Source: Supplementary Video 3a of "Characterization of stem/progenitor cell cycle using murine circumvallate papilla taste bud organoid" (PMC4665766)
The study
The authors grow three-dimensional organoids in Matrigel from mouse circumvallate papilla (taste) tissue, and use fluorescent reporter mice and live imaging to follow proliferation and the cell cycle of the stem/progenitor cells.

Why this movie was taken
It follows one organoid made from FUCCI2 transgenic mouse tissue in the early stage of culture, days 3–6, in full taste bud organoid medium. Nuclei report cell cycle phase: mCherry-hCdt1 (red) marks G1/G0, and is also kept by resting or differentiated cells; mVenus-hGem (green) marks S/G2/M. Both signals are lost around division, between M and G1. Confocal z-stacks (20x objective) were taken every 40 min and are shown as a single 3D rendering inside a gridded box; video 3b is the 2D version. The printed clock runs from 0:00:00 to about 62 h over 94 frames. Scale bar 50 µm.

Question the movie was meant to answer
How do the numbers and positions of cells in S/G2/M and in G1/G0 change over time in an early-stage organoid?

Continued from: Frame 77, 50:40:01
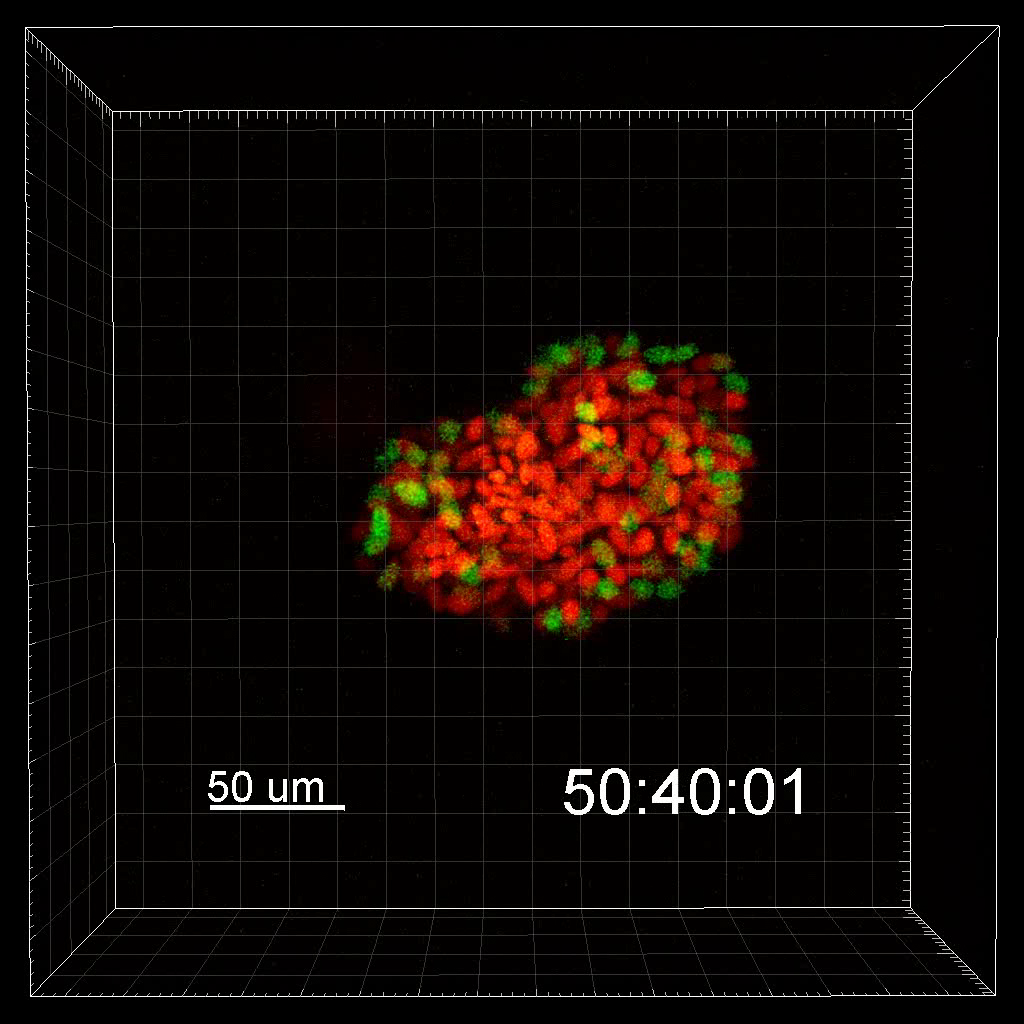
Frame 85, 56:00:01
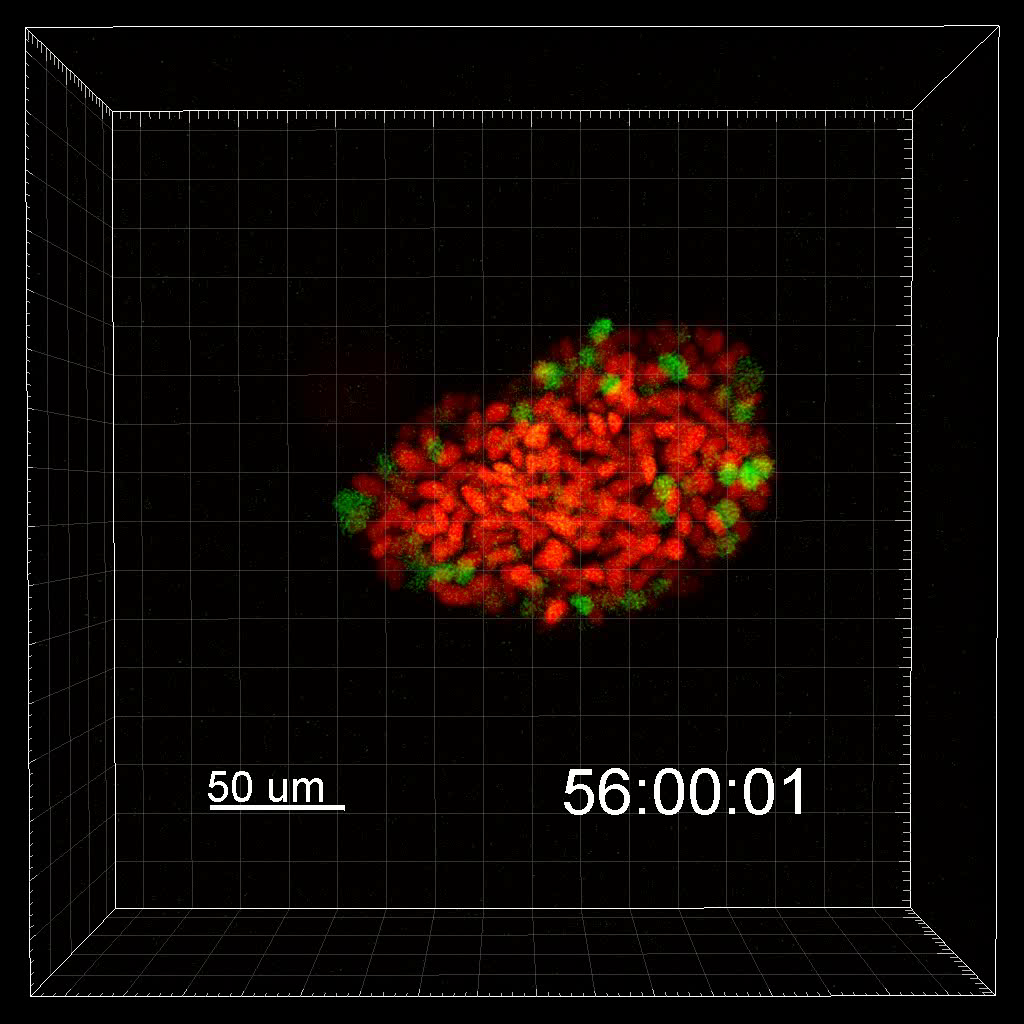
The organoid lets this S/G2/M ring break up, as rim cells probably finish division and return to G1. The left flank loses most of its hGem nuclei between 51:20 and 52:40 and the lower right clears next, while the top stays bright until about 54:00. By 56:00 scattered hGem cells remain, including a bright pair on the right rim.

Enlarged, diffuse hGem patches appear as the ring breaks up: on the left at 52:00 and 53:20, at the bottom and just inside the top margin at 54:00, and at the left tip at 56:00, about 13 µm across. Their size suits mitotic cells after nuclear envelope breakdown, though no daughters are resolved.

The left-flank nucleus that began to gain hGem near 46:40 appears to become the 53:20 patch. If so, it is the third nucleus to take about six to seven hours from visible hGem to mitosis-like swelling. Such agreement suggests a brisk S/G2, although hGem has to accumulate first, so S phase probably starts somewhat earlier.

The interior stays hCdt1-positive. The organoid is 6–10% longer. Its outline looks smoother in this projection, but the notch between the lobes is still present in the matching optical section, so the two lobes remain distinct.

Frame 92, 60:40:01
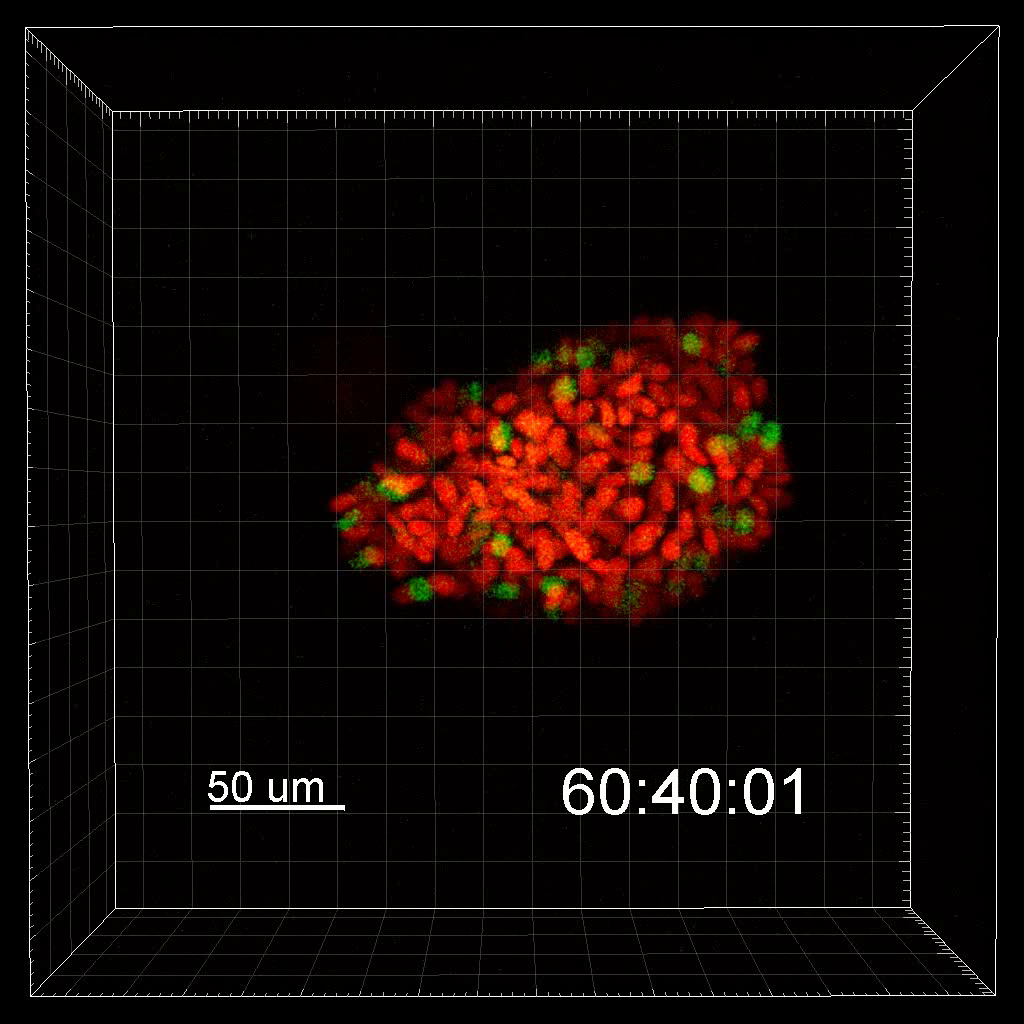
The organoid completes the exit of this S/G2/M cohort while single cells re-enter the cycle, so a scattered, asynchronous pattern replaces the ring. The outermost hGem nucleus at the top is compact at 56:00, swollen and diffuse at 56:40, and gone by 57:20; an upper-right neighbour does the same. On the right rim, the bright pair and neighbours turn into diffuse patches from 57:20, the last clearing by 59:20. This order and speed strongly fit nuclear envelope breakdown followed by APC/C-driven hGem destruction, though daughters remain unresolved.

Just inside the top margin, a nucleus with faint mixed signal at 58:40 gains hGem through 60:40, probably crossing G1/S. Other mixed nuclei overlie the middle, but about two thirds of hGem nuclei still lie within 10 µm of the outline, against two fifths of hCdt1-positive ones, so the rim bias persists without a ring.

The organoid is about 5% longer, now roughly 170 µm, twice its starting width. hGem nuclei are perhaps a tenth to an eighth of those visible, against a quarter to a third initially: hCdt1-positive cells have accumulated faster. In other taste organoids, taste-cell markers appear only around days 7–8 [PMC5479815], so at this age G1, rest or early differentiation is likelier than mature taste cells.

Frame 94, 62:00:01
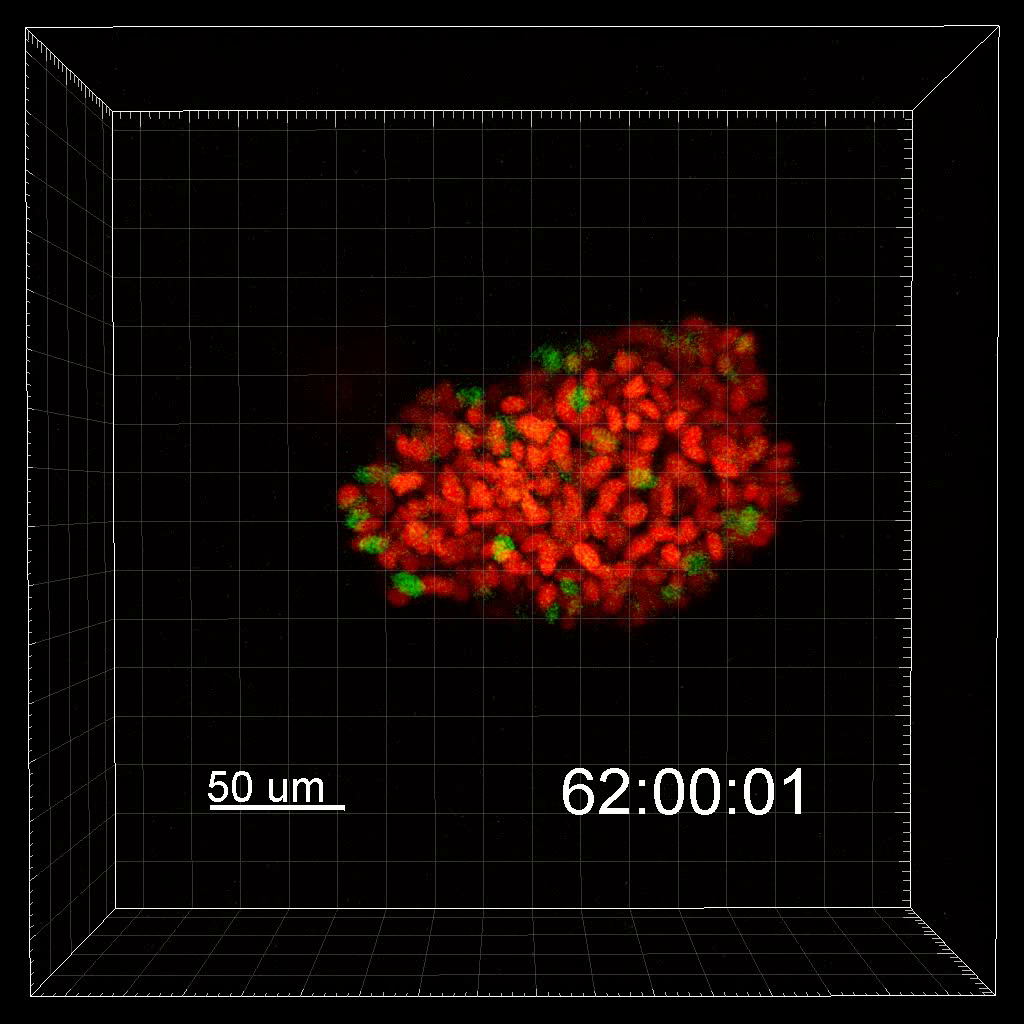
The organoid keeps cycling cell by cell to the end of the recording, but exits from S/G2/M now outnumber entries, and there is no measurable growth over these 80 minutes. Visible hGem nuclei fall by a fifth or more, to fewer than one in ten. Toward the right margin, a compact hGem nucleus swells into a dim, diffuse patch by 61:20 and is gone by 62:00, the mitosis-like sequence seen before; one near the upper right spreads and dims a frame later. Two adjacent hGem nuclei on the right rim, which overlapped until about 60:00, vanish by 61:20. With faint diffuse signal left nearby, they may have entered mitosis together, or be new daughters losing hGem; no parent was followed.

Just inside the top margin, the nucleus I read as crossing G1/S now shows mainly hGem, supporting SCF-Skp2 removal of hCdt1 in S phase. Cells at the left tip keep their hGem.

Over 62 hours, S/G2/M cells gathered along the rim in repeated waves, the fullest at 28:00–32:00, while hCdt1-positive cells came to dominate. Whether those are resting, differentiating or in a longer G1 remains open.

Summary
This organoid grows through progenitors that cycle asynchronously, each passing from hCdt1 (G1/G0) to hGem (S/G2/M) and back as timed proteolysis removes one reporter and then the other. At 0:00 it was about 85 µm across, with hGem in perhaps a quarter to a third of visible nuclei, scattered but often near the rim. S/G2/M cells then gathered along the rim in waves. hGem was common at about 6:40, sparse at 12:00–13:20, and moved between flanks until 24:00. From 28:00 to 32:00 it formed a broken ring over about three quarters of the rim; much of that had cleared by 37:20. A weaker ring formed from 47:20 to 50:40 and broke up by 56:00. From 8:40 onward, compact hGem nuclei repeatedly swelled, became diffuse and vanished within one or two frames, consistent with mitosis, though daughters were never resolved. By 62:00 the organoid was about 170 µm long and elongated, and hCdt1-positive cells dominated. Cycling probably supplied most of these cells, but no lineage was followed.

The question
The movie answers it partly. Visible hGem nuclei rise and fall two- to threefold, lowest around 13:00 and 44:00 and highest near 32:00 and 50:40, and end no more numerous than at the start. hCdt1-positive nuclei increase about threefold, so the S/G2/M share falls to roughly a tenth. Position shifts from mixed at 0:00 to a rim bias that is clearest at 28:00–32:00 and persists, more loosely, to the end. The optical section of the same organoid (Video 3b) supports this: hGem nuclei lie mostly in the outer layers, and deeper nuclei are mainly hCdt1-positive. Counts remain estimates from a projection: nuclei overlap, and deep hGem may be under-detected as the organoid thickens. hCdt1 alone cannot separate G1 from rest or differentiation.

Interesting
Three nuclei could be followed from mainly hCdt1 to hGem to mitosis-like swelling, at about 2:40–8:40, 35:20–42:40 and 46:40–53:20. Each took about six to seven hours, suggesting a brisk, fairly uniform S/G2. Confidence is moderate, because neighbours overlap and hGem shows only after it accumulates. A PCNA reporter with tracking in three dimensions would test it.

The fullest ring and the later one began roughly a day apart, so rim progenitors may be partly synchronized, by shared ancestry or medium changes. Confidence is low: rim hGem also peaked near 6:40 and, less, near 41:20, in one organoid. Tracking lineages in several organoids, with feeding times shifted, would test this.

Swollen, mitosis-like patches were common at the outer margin (left rim at 10:00, top at 24:00, right rim at 57:20–59:20), but some overlay the middle (8:40, 42:40, 46:40). Progenitors may divide in the matrix-facing layers, as in other lingual organoids, where Ki67 and keratin 5/14 mark the periphery [PMC4783902]. Confidence is moderate for mitosis and low for polarity. A histone reporter, with phospho-histone H3, keratin 14 and ZO-1 staining, would test both.

A cycling pool that fluctuates without net growth, amid rising hCdt1, suggests that progeny increasingly leave the cycle or pause in G1. Confidence is moderate for the trend, low for the cause. A long EdU pulse-chase with Ki67, p27, keratin 8 and keratin 13 staining would separate slow cycling, rest and differentiation.

